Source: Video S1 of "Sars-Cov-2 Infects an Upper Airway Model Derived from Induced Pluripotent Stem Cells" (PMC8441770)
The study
The authors derive airway basal-like cells from human iPSCs (lines SB-AD2 and SB-AD3), grow them on porous transwell inserts, and expose the upper (apical) side to air for several weeks so that they differentiate into an airway-like epithelium. They then characterise the tissue and test its use for studying respiratory virus infection.

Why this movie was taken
It is part of the basic functional description of the epithelium, looking at its apical surface for cilia activity. Single greyscale panel, no fluorescent marker. The methods describe high-speed phase-contrast imaging with a x20 objective, 512 x 512 pixels, 100 frames per second for 5.5 s (550 images), at 37°C, after washing the apical surface with medium. This file has only 135 frames, so its playback timing relative to the recording is unsure. Cell line, culture age and any treatment are not stated for this clip; no clock or scale bar is visible.

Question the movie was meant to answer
Is there movement at the apical surface of the culture, and if so, where and of what kind?

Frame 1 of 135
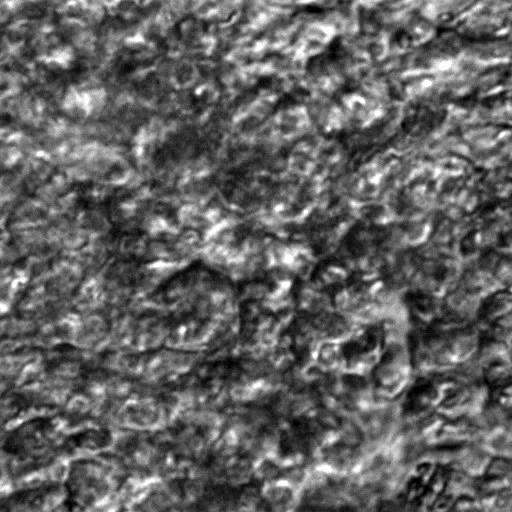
The tissue is an airway-like epithelium grown from human iPSC-derived basal-like cells, with its apical face now washed with medium. In native airway, basal cells anchor the sheet and renew it, secretory cells release mucins and fluid, and multiciliated cells each carry some hundreds of motile cilia. Axonemal dynein, burning ATP, slides the microtubule doublets to bend each cilium, typically around ten or more strokes per second near body temperature, and coordinated strokes carry mucus along. The recording asks whether these iPSC-derived cells have built that working motor, and whether it runs in scattered cells or across the sheet.

Here the cells form a crowded, continuous and uneven layer: phase contrast, which follows refractive index and thickness, gives dense granular texture everywhere, with no obvious bare gaps. Some rounded outlines and curved ridges are probably bulging cells, folds or cell borders, and the small bright bodies could be vesicles, retained mucus or shed material. None of this identifies a cell type. Single cilia are too thin to resolve at this magnification, so a still cannot separate ciliated from non-ciliated cells, or beating from stationary cilia. Rapid, repeated flicker confined to particular cell surfaces would be the evidence, as distinct from drift of the whole sheet or passively carried debris.

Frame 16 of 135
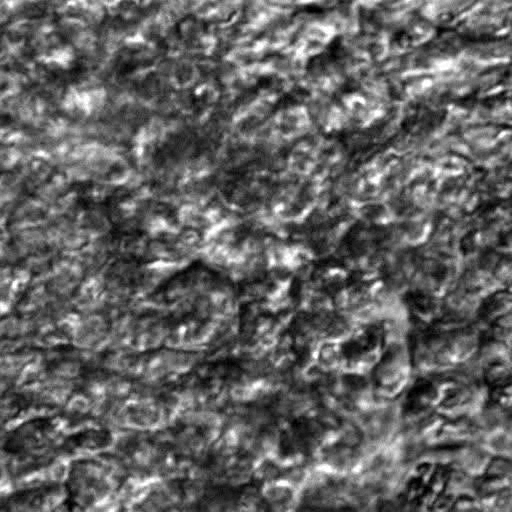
Cilia are almost certainly beating in several separate parts of this epithelium, while the sheet between them holds still. Rapid alternation recurs in a compact patch and a broader one at the field margin beyond the large rounded outline, in a bright body on the outline's other side, and in a band of cells past the ringed hollow. Contrast there swings to and fro about every two to two and a half frames, some six to nine times more strongly than over quiet cells. It stays on the same surfaces and runs at slightly different rates, which noise, drift or compression would not do.

If the file keeps one in four of the 100 frames per second, this is about 10 to 12 strokes per second, or 13 to 15 if faster strokes have been undersampled. Both lie within the 8-25 Hz given for airway cilia at 37 °C (PMC7312665). Consecutive frames would require 40 to 50, which is implausible.

Beside the bright body, a dark curved edge next to a bright crescent flattens within about eight frames and stays flat. This slower shift is not a stroke; soft surface material displaced near beating cilia would fit.

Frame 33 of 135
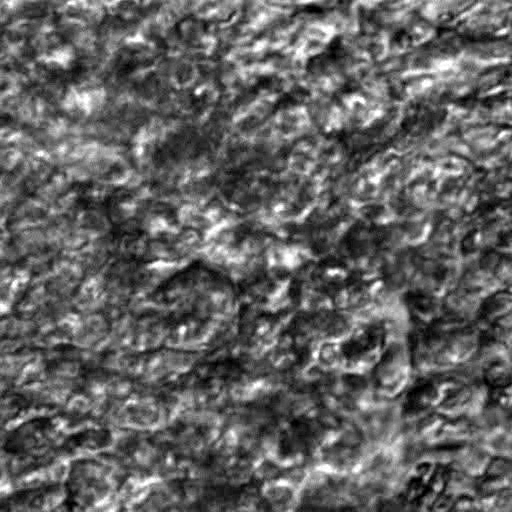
The cilia keep beating in the same patches, and the material around the bright body is slowly turning as a local swirl. Its centre lies between the bright body and the ringed hollow, and the turn is counterclockwise as filmed: structures facing the rounded outline slide one way while those near the ringed hollow slide the other. Displacement is small, but it runs in one sense around most of the circle, and nothing comparable occurs elsewhere in the sheet. Cells outside it hold their places.

The bright body flickers about once every 2.3 frames, so the pale strand and tapering edge beside it, which fade and partly reappear, are probably beating cilia or material they shake, sampled too sparsely to show each stroke. Cilia with a shared stroke direction could drag soft mucus or a loose surface layer round in this way; in human bronchial cultures, ordered beating drives circular mucus flow over domains from about 10 micrometres upward (PMC5799192). That cause is a guess here, because recoil after the wash could also move the material, though closed rotation is less expected of it.

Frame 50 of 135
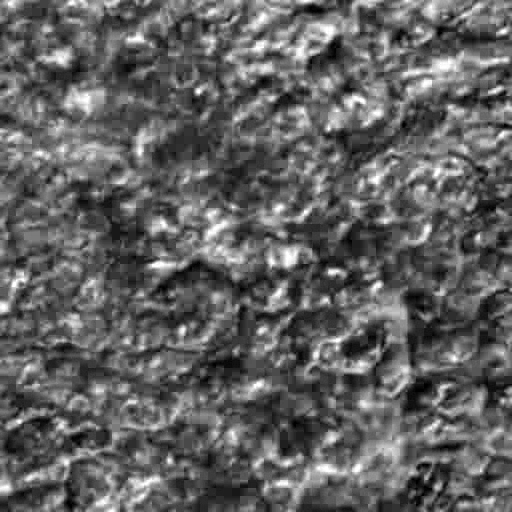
The swirl between the bright body and the ringed hollow now turns at its fastest so far, and the ciliated patches go on beating. Just below the bright body, a small bright spot and nearby fragments shift and change form progressively rather than flickering about one position, so this is a real rearrangement of the surface. The large rounded outline and most of the sheet stay in register, as expected of cells held by junctions and basal attachment.

Beating in the bright body is as strong as before, and both marginal patches remain active. In the band past the ringed hollow, the flicker dwindles toward frame 50. Those cells are caught close to two frames per stroke, so successive frames slip toward the same two mid-stroke positions and the motion seems to fade. A sampling effect is therefore more likely than a pause, although a genuine lull cannot be excluded. The blocky current frame is a compression refresh and adds no motion of its own. Material is being displaced locally, but nothing crosses the field, and I see no shared beat between patches.

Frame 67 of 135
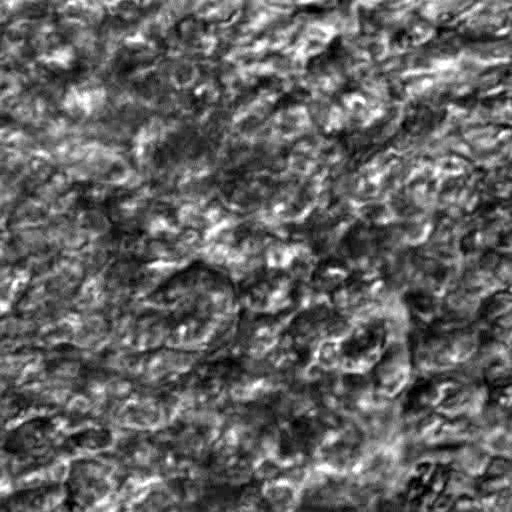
Cilia in the bright body beat strongly over this interval, while the material around them keeps turning. The bright mass starts to open into a notch, and the spot and fragment below it keep changing form. These changes build steadily through two compression refreshes, so they belong to the surface and not to the file. The rounded outline stays fixed. The ringed hollow keeps its overall shape, but its near side is being carried slightly along with the swirl.

The turning is not that of a rigid disc: the material nearer the centre has rotated through a larger angle than that farther out, and movement falls away beyond about an eighth of the field's width from the centre. Sheared motion of this kind fits a soft, tethered layer, such as mucus or loosely held cells, better than the anchored epithelium itself.

The two marginal patches continue beating. The band past the ringed hollow is at its faintest for much of the interval, again probably because its strokes are sampled close to twice per cycle. Patches differ slightly in rate, so there is no sheet-wide synchrony.

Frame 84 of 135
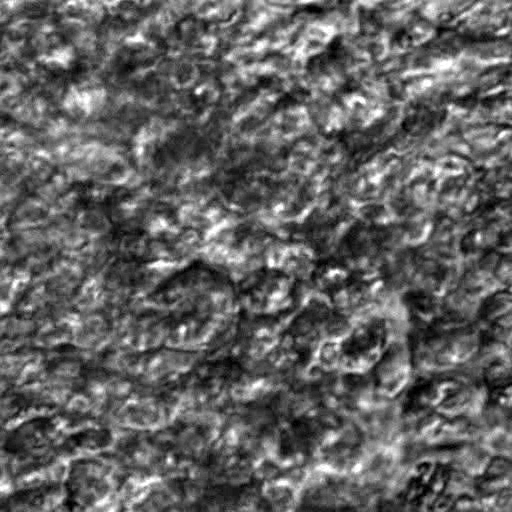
The surface beside the beating bright body is now reshaped most visibly. The body's notch widens, one bright prong weakens, and a pale arch spreads over a rounded, granular, probably cell-sized area. Just below, a bright spot and a separate fragment become one continuous arch. Both changes are clear by about frame 75 and persist as fine texture recovers from a compression refresh. The body itself is shifting and changing form, since much of its bright mass moves toward the rounded outline as the swirl turns.

These are slow displacements, distinct from the strokes, which continue at about one per 2.3 frames in the bright body and in the other patches. The flicker in the band past the ringed hollow is strong again, as expected if its earlier fading came from sampling. The most economical reading is that beating cilia shake and slowly drag soft material lying on or beside them, uncovering the granular area. A bulging cell surface rising into focus could look similar. The rounded outline stays in place and the pale band has barely shifted, so the anchored sheet is not moving as a whole.

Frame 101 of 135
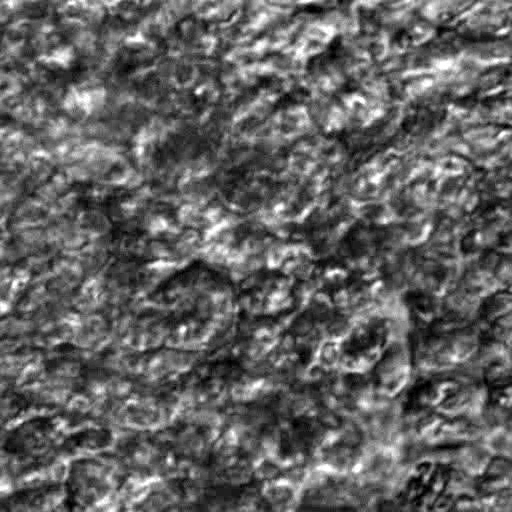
The swirl is slowing, and the lower arch beside the bright body comes apart again. A gap between its bright spot and fragment is present by about frame 93, before the compression refresh near frame 98, so the refresh did not create it. This is not a recoil to the earlier arrangement: the spot has drawn out into a strand, the fragment has become a separate curve, and the material around them continues its progressive change. A soft strand stretched until it separates would look like this, as would two overlapping structures sliding past one another.

Flicker at the site of the lower arch falls to roughly half its earlier strength, while the bright body next to it and the other patches keep beating. Material carried away from underlying cilia, or cilia that have slipped out of focus or become loaded, could explain the local loss. The slower turning over the same period may be connected, but timing alone does not show that. The upper arch persists over the granular area, and the rounded outline is unchanged.

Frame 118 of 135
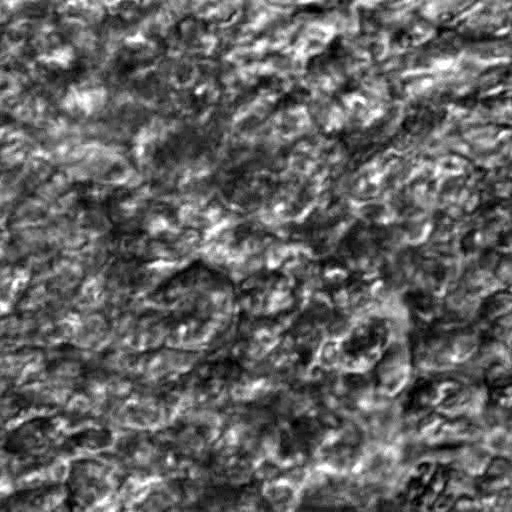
Cilia continue to beat in all the main patches, and one of them, the compact patch at the field margin, now reshapes as it beats. From about frame 109 its bright streaks shift and merge into a different pattern, while its rapid flicker becomes somewhat stronger. Such a change in resting form with beating preserved suggests that a tuft, or mucus lying over it, has been repositioned; the cell beneath could also be deforming. The broader patch beside it does not follow, so this is a local event.

Around the bright body the swirl goes on turning in the same sense, but more slowly. The upper arch still spans the granular area, the bright spot's strand pinches into two, and the fragment stays apart. The pinch deepens over many frames, which a single compression refresh would not produce. Flicker remains weak at the lower arch but continues in the bright body above it, so the slowdown is not a general arrest of cilia. The rounded outline holds still, and no material is carried across the field.

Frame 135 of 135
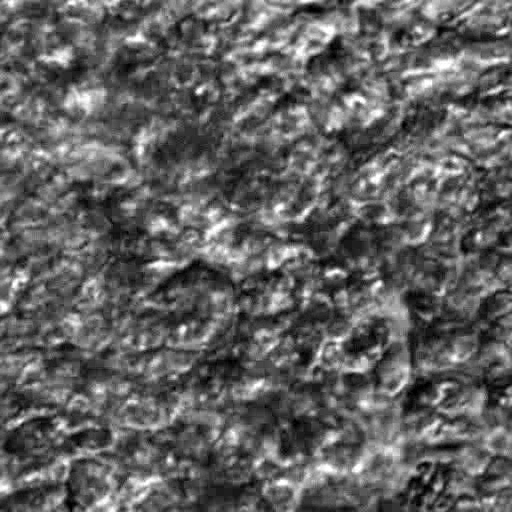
The epithelium ends the clip with its ciliated patches still beating, so nothing suggests that ciliary activity ran down. The compact marginal patch keeps its new form and still flickers strongly, as do the broader patch near it and the bright body. The band past the ringed hollow is weaker at the end but has not stopped. Around the bright body, the swirl has slowed to less than half its fastest rate; the upper arch and the pinched strand persist.

Across the clip, then, rapid repeated beating occupies roughly 6% of the field, in a few discrete areas with slightly different rates. The rest of the sheet, including the rounded outline, stays anchored. One swirl about a quarter of the field wide has turned by only three to four degrees on average, counterclockwise as filmed. It overlaps beating cells, which probably drive it, but recoil of soft material after the wash remains possible. This culture has therefore built working ciliary motors in some of its cells, without evidence of a beat shared across the sheet. Sparse sampling prevents reading stroke shape, wave direction or an exact frequency.

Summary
This epithelium, grown from human iPSC-derived basal-like cells, stays anchored while discrete patches of its apical surface beat from the first frames to the last. In native airway, dynein bends the cilia of multiciliated cells so that they move the mucus secreted by their neighbours. Here rapid to-and-fro flicker marks a compact and a broader patch at the field margin, a bright body beside the large rounded outline, and a band of cells past the ringed hollow. Together they cover roughly 6% of the field, within the wide range of primary bronchial cultures but below their average of 16% (PMC5799192). Around the bright body, surface material also turns slowly, counterclockwise as filmed, in a swirl about a quarter of the field wide. It goes fastest around frames 37 to 61, then slows. Within it the bright body opens into a notch by frame 67, a pale arch spreads over a granular area by frame 84, and a lower arch joins and then pulls apart by frame 93. The compact marginal patch changes form from about frame 109 while still beating.

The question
Yes, the apical surface moves, in two ways. The first is rapid, regular, local beating, almost certainly by cilia, repeating about every 2 to 2.7 frames at rates that differ between patches. If one frame in four was kept, that is about 9 to 12 strokes per second, or 13 to 16 if faster strokes were undersampled; both fit the 8-25 Hz given for airway cilia at 37 °C (PMC7312665). Frames 1 to 12 show it most cleanly. The second is the slow swirl, seen by comparing frames 1, 67 and 135. There is no sheet-wide beat and no material carried across the field. Still frames cannot resolve the cilia, and the sampling hides stroke shape, wave direction and exact frequency.

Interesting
1. Beating is patchy, and neighbouring patches keep different rates, so these ciliated groups are not locked to a single rhythm. I am sure of the patchiness and fairly sure of the differences, less so of the absolute rates. The original 100 frames per second would settle the rates, and staining the same field for acetylated tubulin would show whether quiet areas lack cilia or carry still ones.

2. A swirl overlaps one ciliated patch. In human bronchial cultures, ordered beating drives circular mucus flow (PMC5799192), so these iPSC-derived cells may already share a local stroke direction. I am confident of the turning, moderately so of the cause. Tracking added beads before and after reversible dynein inhibition would test whether the cilia drive it.

3. The swirl slows to less than half its peak while the bright body keeps beating. Flicker at the lower arch weakens at about the same time. Soft material tethered to the sheet could be reaching its elastic limit, or local drive could be lost. I am sure of the slowing and guessing at the reason. A longer recording would help: tethered mucus should stall or recoil, whereas free mucus should keep turning.

